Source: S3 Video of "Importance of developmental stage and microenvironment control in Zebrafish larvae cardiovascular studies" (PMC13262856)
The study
The authors film the beating hearts of wild-type (AB strain) zebrafish embryos and larvae at set ages between 24 and 80 hours post-fertilization (hpf), and at 72 hpf under slightly different water temperatures and pH values. From the videos they measure heart rate, cardiac output and ejection fraction, using the ventricle as the region of interest.

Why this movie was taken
It is the representative example for 72 hpf, at 27°C with no drug treatment; companion videos show 24 and 48 hpf. It is a single panel of greyscale transmitted-light imaging on an inverted microscope with a 20X objective. There is no fluorescent marker; contrast comes from the tissue itself. The animal lies in embryo medium in a 96-well plate, neither anaesthetised nor immobilised, so whole-body movement is possible. The methods state 10 s recordings at 60 frames per second; this file has 296 frames, so its frame interval is uncertain. No clock, label or scale bar is visible in the first and last frames.

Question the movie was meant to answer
How does the heart beat at this age, in rate, regularity and chamber movement?

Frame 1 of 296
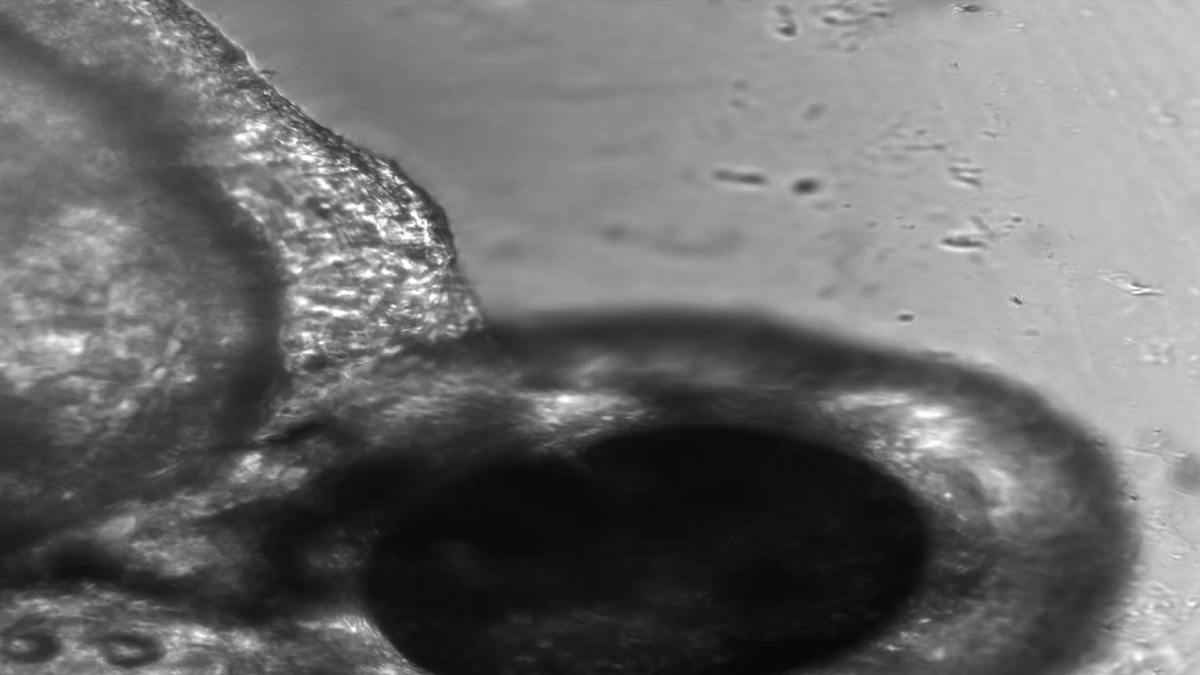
The heart of this 72 hpf zebrafish lies on the ventral side, in the wedge of tissue between the large rounded yolk and the head, which is recognisable by its densely pigmented eye and, farther back, the ear with its two ring-like otoliths. By this age, other work shows, the heart tube has looped into two chambers. Pacemaker cells at the venous inflow start each beat. The impulse crosses the atrium, slows at the atrioventricular canal so that the ventricle can fill, then spreads through the ventricle, which ejects blood into the outflow tract toward the gills. Developing valve tissue limits backflow.

The movie tests how fast and evenly this sequence repeats at 27°C without drugs, and how far the chamber walls move. Ventricular size at full filling and full contraction underlies the cardiac output and ejection fraction.

For now the heart is caught at one unknown moment of its cycle. The bright, grainy wedge probably combines pericardial wall, overlying skin, heart muscle and blood cells, since unstained tissue gives contrast only by refracting light. Neither chamber has a clear border, so atrium and ventricle cannot yet be told apart. The pericardial region shows no obvious ballooning that would suggest oedema, but one view cannot exclude it.

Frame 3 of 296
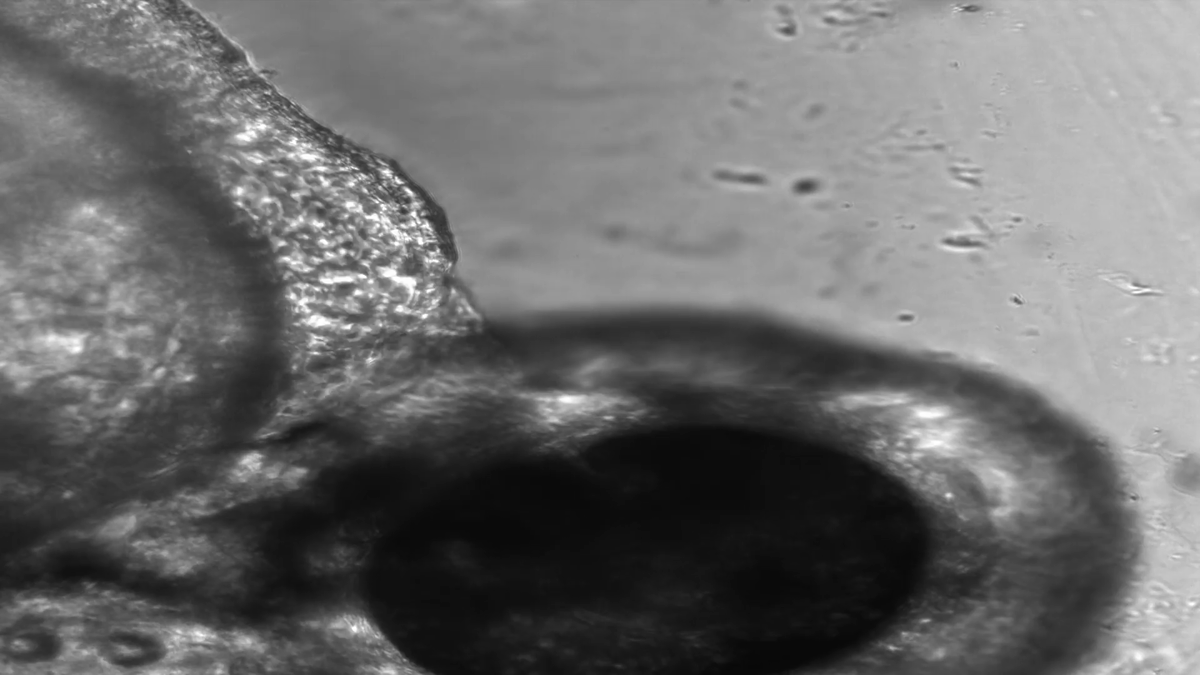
The heart is partway through a beat, and the chamber nearest the head is probably filling. Over two frames the grainy mass shifts toward the head and its edge rounds up beside the ventral skin, while the eye, otoliths and yolk stay put, so the heart drives the motion rather than the whole animal. The dense grain that had reached into the corner between skin and head clears, leaving a paler gap, and the skin above it draws in enough to notch the ventral outline. This could be a relaxed ventricle, judging by its place near the head, whose wall is stretched by arriving blood. A swing of the whole heart toward the head would look similar, so diastole is not established.

Along the yolk, streaked texture gives way to small rounded profiles, probably blood cells that have slowed or come into focus. Much of the graininess may therefore be blood as well as heart wall. The interval is about 35–70 ms, depending on the true frame rate, too short to give a heart rate.

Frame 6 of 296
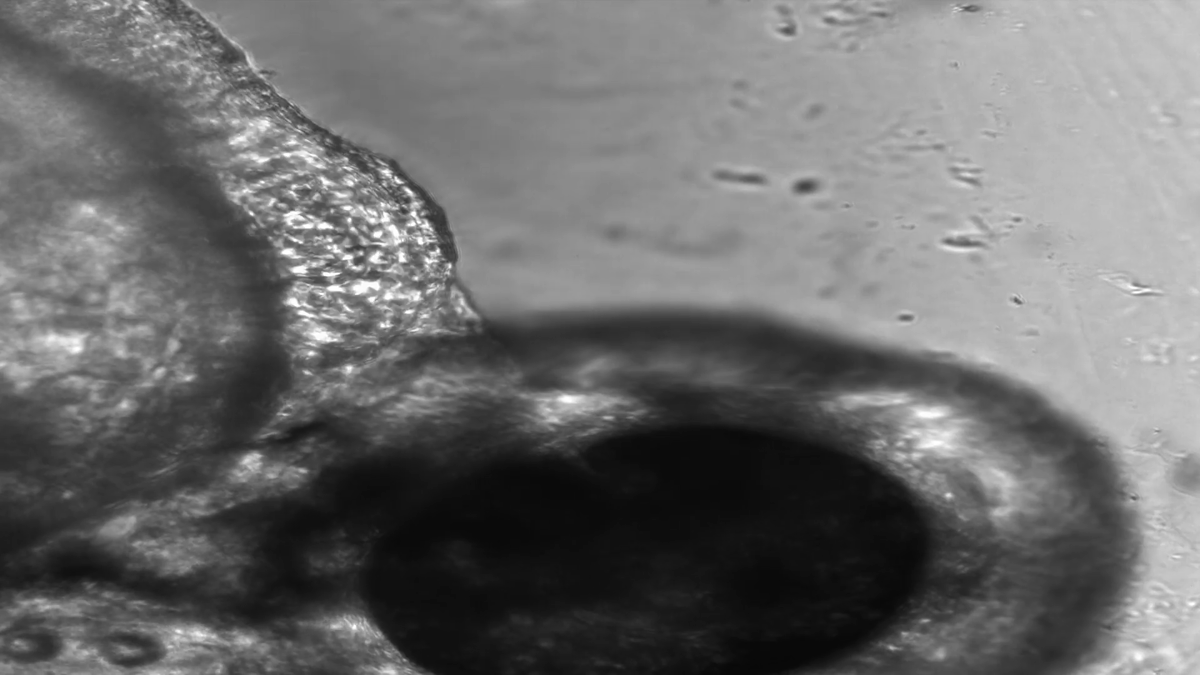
The chamber near the head keeps expanding. Its edge moves farther toward the head and rounds out over three frames, so the pale gap beside it narrows, and its head-side border becomes a thin, smooth arc, as a wall would if stretched by filling. In the corner between yolk and head, a small pocket of rounded profiles flattens and disappears over the same frames. The simplest reading is that the atrium, in that corner, is emptying into a relaxed ventricle, although a swing of the whole heart toward the head could add to it. The notched ventral outline barely changes, so the movement lies beneath the skin.

At the same time, the small rounded profiles along the yolk give way to streaks running across the wedge between yolk and ventral wall. Probably blood cells are speeding up and smearing during each exposure, but sliding heart wall could add to this, and the direction of flow cannot be read.

This took about 50–100 ms. Other work puts a beat at this age near 300–500 ms, so this would be only part of one cycle.

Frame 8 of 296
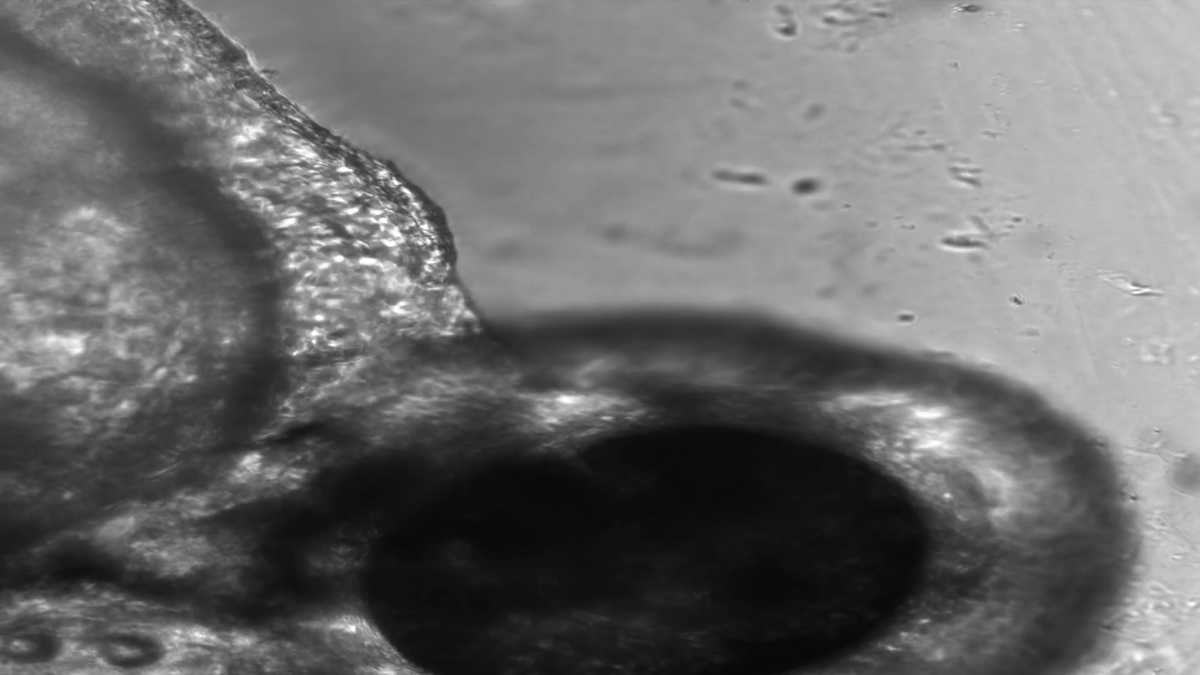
The heart has changed phase: the chamber that had been expanding toward the head now pulls abruptly away from it, probably as its muscle shortens and drives blood out. At the start, densely packed, high-contrast profiles, probably blood cells and heart wall together, fill the wedge almost to the head. They then form curved bands around a rounded mass, and by now the part nearest the head is paler and smoother, with the densest grain left along the ventral wall. The yolk and eye hold still and the skin above shifts only slightly, so this is internal heart motion.

Loss of contrast fits fewer blood cells in that region, but the chamber tilting out of focus would look similar. The curved bands could be turning blood or a sliding wall. The pull takes about two frames, while the headward expansion before it took about five, which fits a slow filling followed by a fast contraction. From its place near the head the ventricle is the likelier chamber, but its border cannot be followed all the way round.

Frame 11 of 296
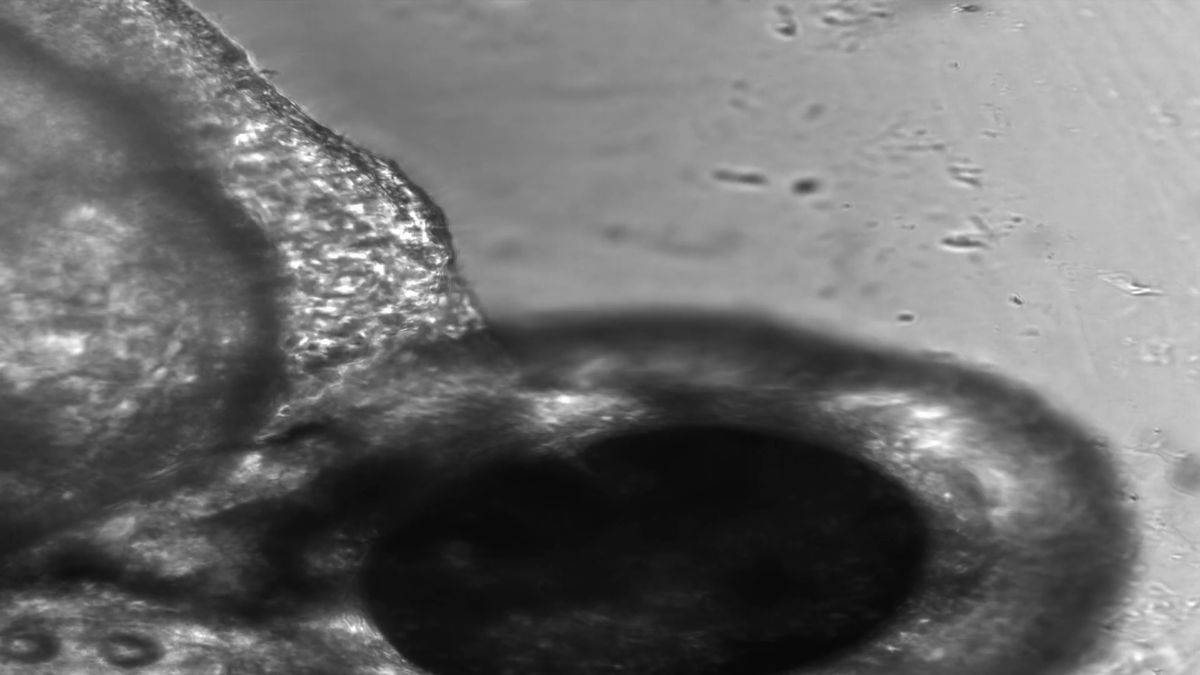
The heart region nearest the head has probably begun to relax. The paler, smoother zone regains coarse grain within about two frames, then changes more slowly, until the whole wedge between yolk, head and ventral skin looks evenly packed. If the grain is mainly blood cells, a relaxing chamber is taking in blood and its inflow is slackening.

Small rounded profiles gather again in the corner between yolk and head, in a pocket bounded by a thin, sharp line on its head side. This pocket is where profiles vanished as the larger chamber expanded, so it may be the atrium refilling from the veins while the ventricle relaxes. Heart wall swinging back into focus would look much the same.

Yolk and eye stay fixed, while the skin over the heart moves outward again by a few percent of the wedge's depth, as expected if the heart beneath is gaining volume. This phase lasted about 50–100 ms, and without a traceable chamber border it cannot yet be called ventricular filling or a completed beat.

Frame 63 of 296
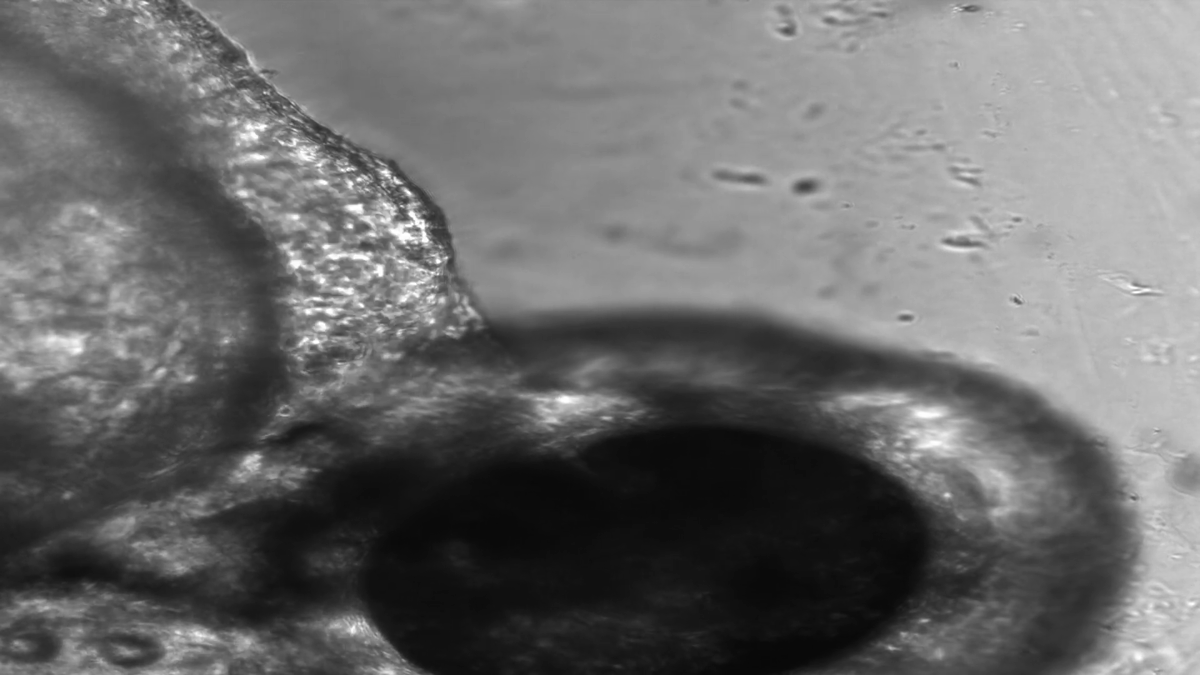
The heart keeps beating with no obvious change in overall state: yolk, eye and surrounding tissue hold their places, and the pericardial region has not swollen. The muscle repeats its movement about every 10.3 frames. At about 30 frames per second (296 frames over 10 s), that gives about 0.35 s per beat, or 175 beats per minute; 60 frames per second would give an implausible 350, against about 210 reported at 28°C (PMC7005164). The 50–100 ms phases in earlier notes are therefore probably nearer 100 ms.

In the latest cycle, a smooth curved border bulges toward the head, then withdraws within a frame or two as the contents form curved streaks and the region near the head pales. Coarse grain and small profiles then return to the corner between yolk and head more gradually. This fits a chamber that fills, shortens abruptly and relaxes. Its place near the head and ventral skin suggests the ventricle, with the atrium refilling in the corner, but overlap or a swing of the whole heart could contribute. One cycle cannot establish regularity.

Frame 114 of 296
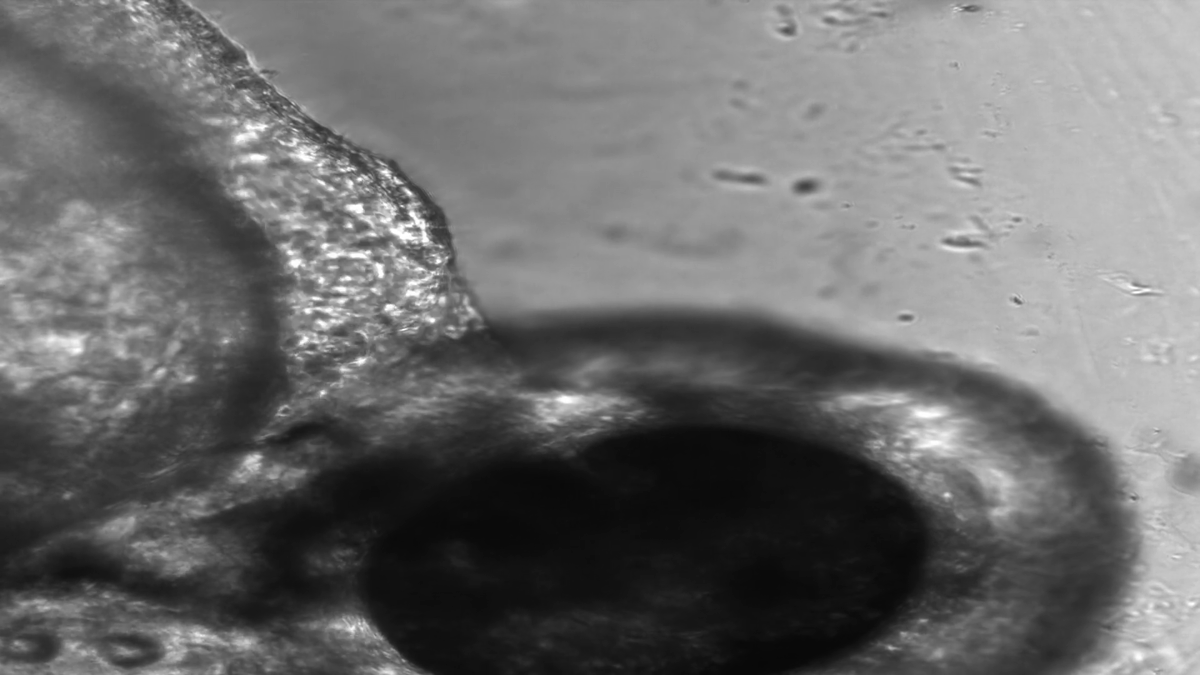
The heart has kept its rhythm and overall state: the same movement recurs in about ten frames, and yolk and eye are unchanged. The start and end of this 51-frame interval catch the tissue in a similar phase, which fits five beats of about 10.2 frames, or roughly 175 beats per minute at the assumed 30 frames per second. No beat in the interval is skipped, which supports steady pacemaker firing.

The latest cycle hints at chamber order. A pocket with a rounded border in the corner between yolk and head fades over two or three frames. As it fades, the larger mass under the ventral skin swells and rounds toward the head. About three frames later that mass shows curved bands and paler contents, and profiles gradually return to the corner. This could be the atrium emptying into the ventricle, which fills at the same time and then contracts as the atrium refills. Overlapping walls or a swing of the whole heart remain possible.

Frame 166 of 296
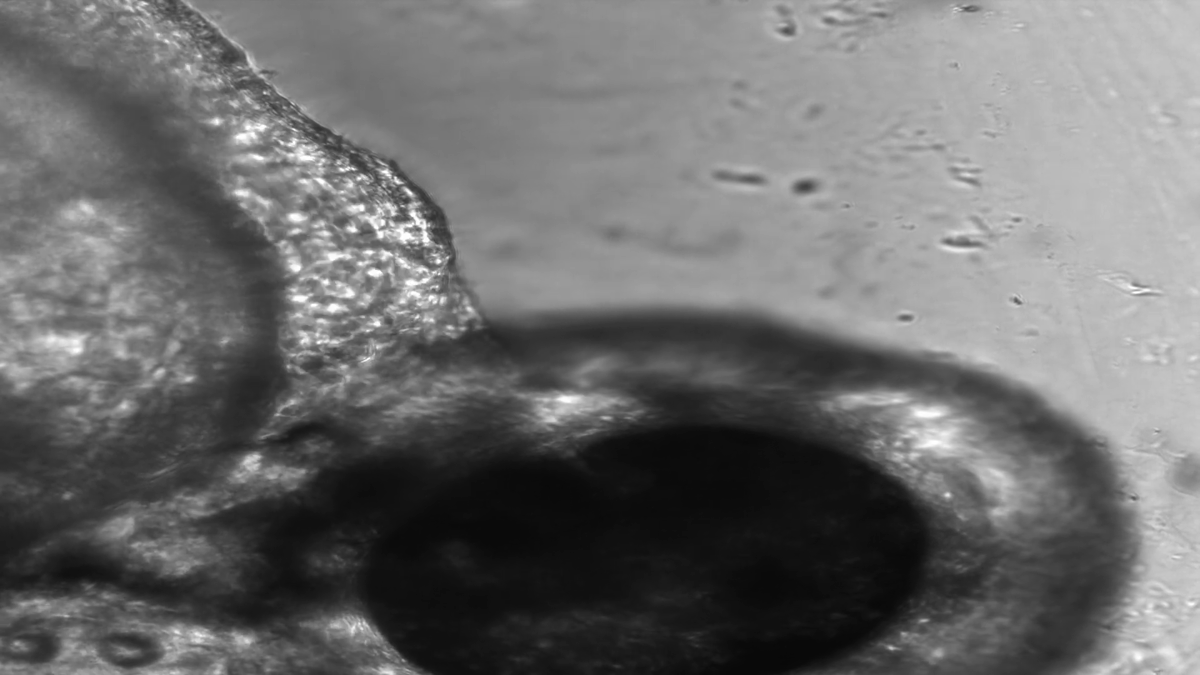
The heart keeps its rhythm and the order of its movements, with no visible change in the yolk, the eye or the pericardial outline. Its tissue returns to nearly the same phase after about 51–52 frames, or five beats of 10.2–10.4 frames, close to the previous estimate. At the assumed 30 frames per second, this is about 175 beats per minute. Pacemaker firing therefore shows no clear drift, although small beat-to-beat differences would be hidden by sampling only about ten frames per cycle.

The latest beat supports the proposed chamber order. Rounded profiles in the corner between yolk and head give way to streaks, then dense grain spreads through the larger mass. Curved bands follow abruptly around a paler centre, while profiles are already returning to the corner. This fits an atrium that empties, then starts refilling as the ventricle contracts. Two chambers moving out of phase explain this better than a simple swing of the whole heart, but with no traceable wall, ejection fraction cannot be judged by eye here.

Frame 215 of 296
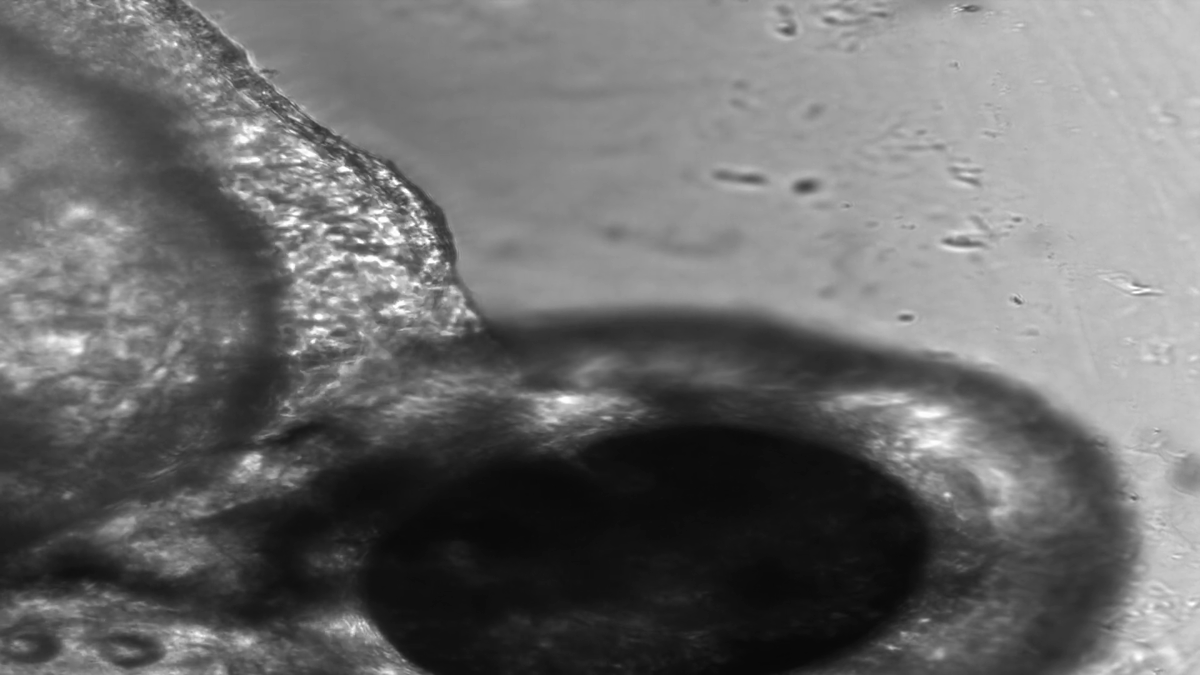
The heart still beats with the same order of movements and nearly the same rhythm. The tissue returns to a similar streaked state after about ten frames, and the small-profile phase seen at the start recurs after about 41 frames, or four beats of 10.2–10.3. At the assumed 30 frames per second this is again about 175 beats per minute. No beat drops out. Early in the interval the beats run up to about one frame late, then one shorter beat restores the timing. This may be a slight wobble of the pacemaker or uneven spacing of the recorded frames.

Within the latest beat, the contents seem to move fast twice. Streaks settle into small profiles, streaks return near the head, then curved bands form around a rounded mass before the region near the head pales and streaks again. Two bursts per beat fit blood leaving the atrium, then the ventricle contracting while the atrium refills. Blood arriving through the common cardinal vein over the yolk could add to the streaking, so not all of it need lie inside a chamber.

Yolk and eye remain unchanged.

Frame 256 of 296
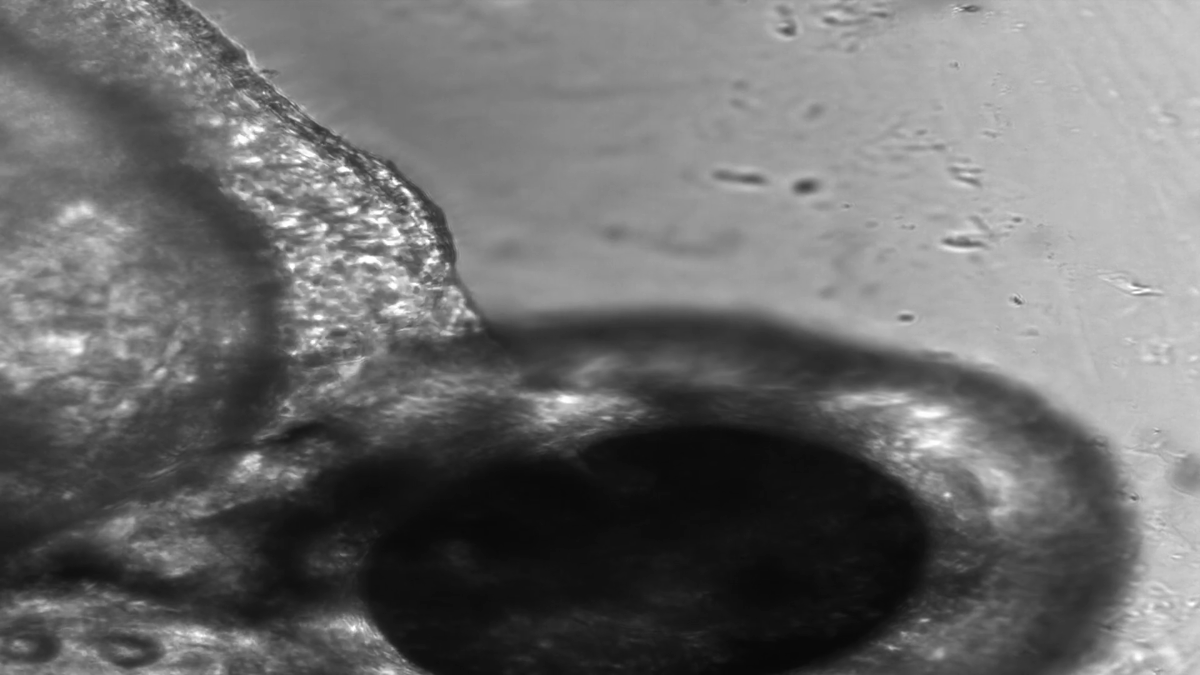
The heart keeps its pace and its order of movement. The tissue returns to nearly the same streaked, paler state after 41 frames, which fits four beats of about 10.25 frames, or again about 175 beats per minute at the assumed 30 frames per second. The latest beat repeats the two bursts of motion. Streaks give way to rounded profiles, then return near the head within about a frame. Curved bands follow around a mass near the ventral skin, then the part nearest the head pales again. Recurrence in another beat makes alternating atrial and ventricular contraction more likely, though chamber borders remain untraceable.

Yolk and eye hold still, so this unanaesthetised animal does not move; only the skin over the heart shifts slightly and returns with each beat. The steady rate is probably set by pacemaker cells at the venous inflow. In other work, contraction starts there and embryos lacking functional Islet-1, which marks those cells, have slow hearts (PMC3473062).

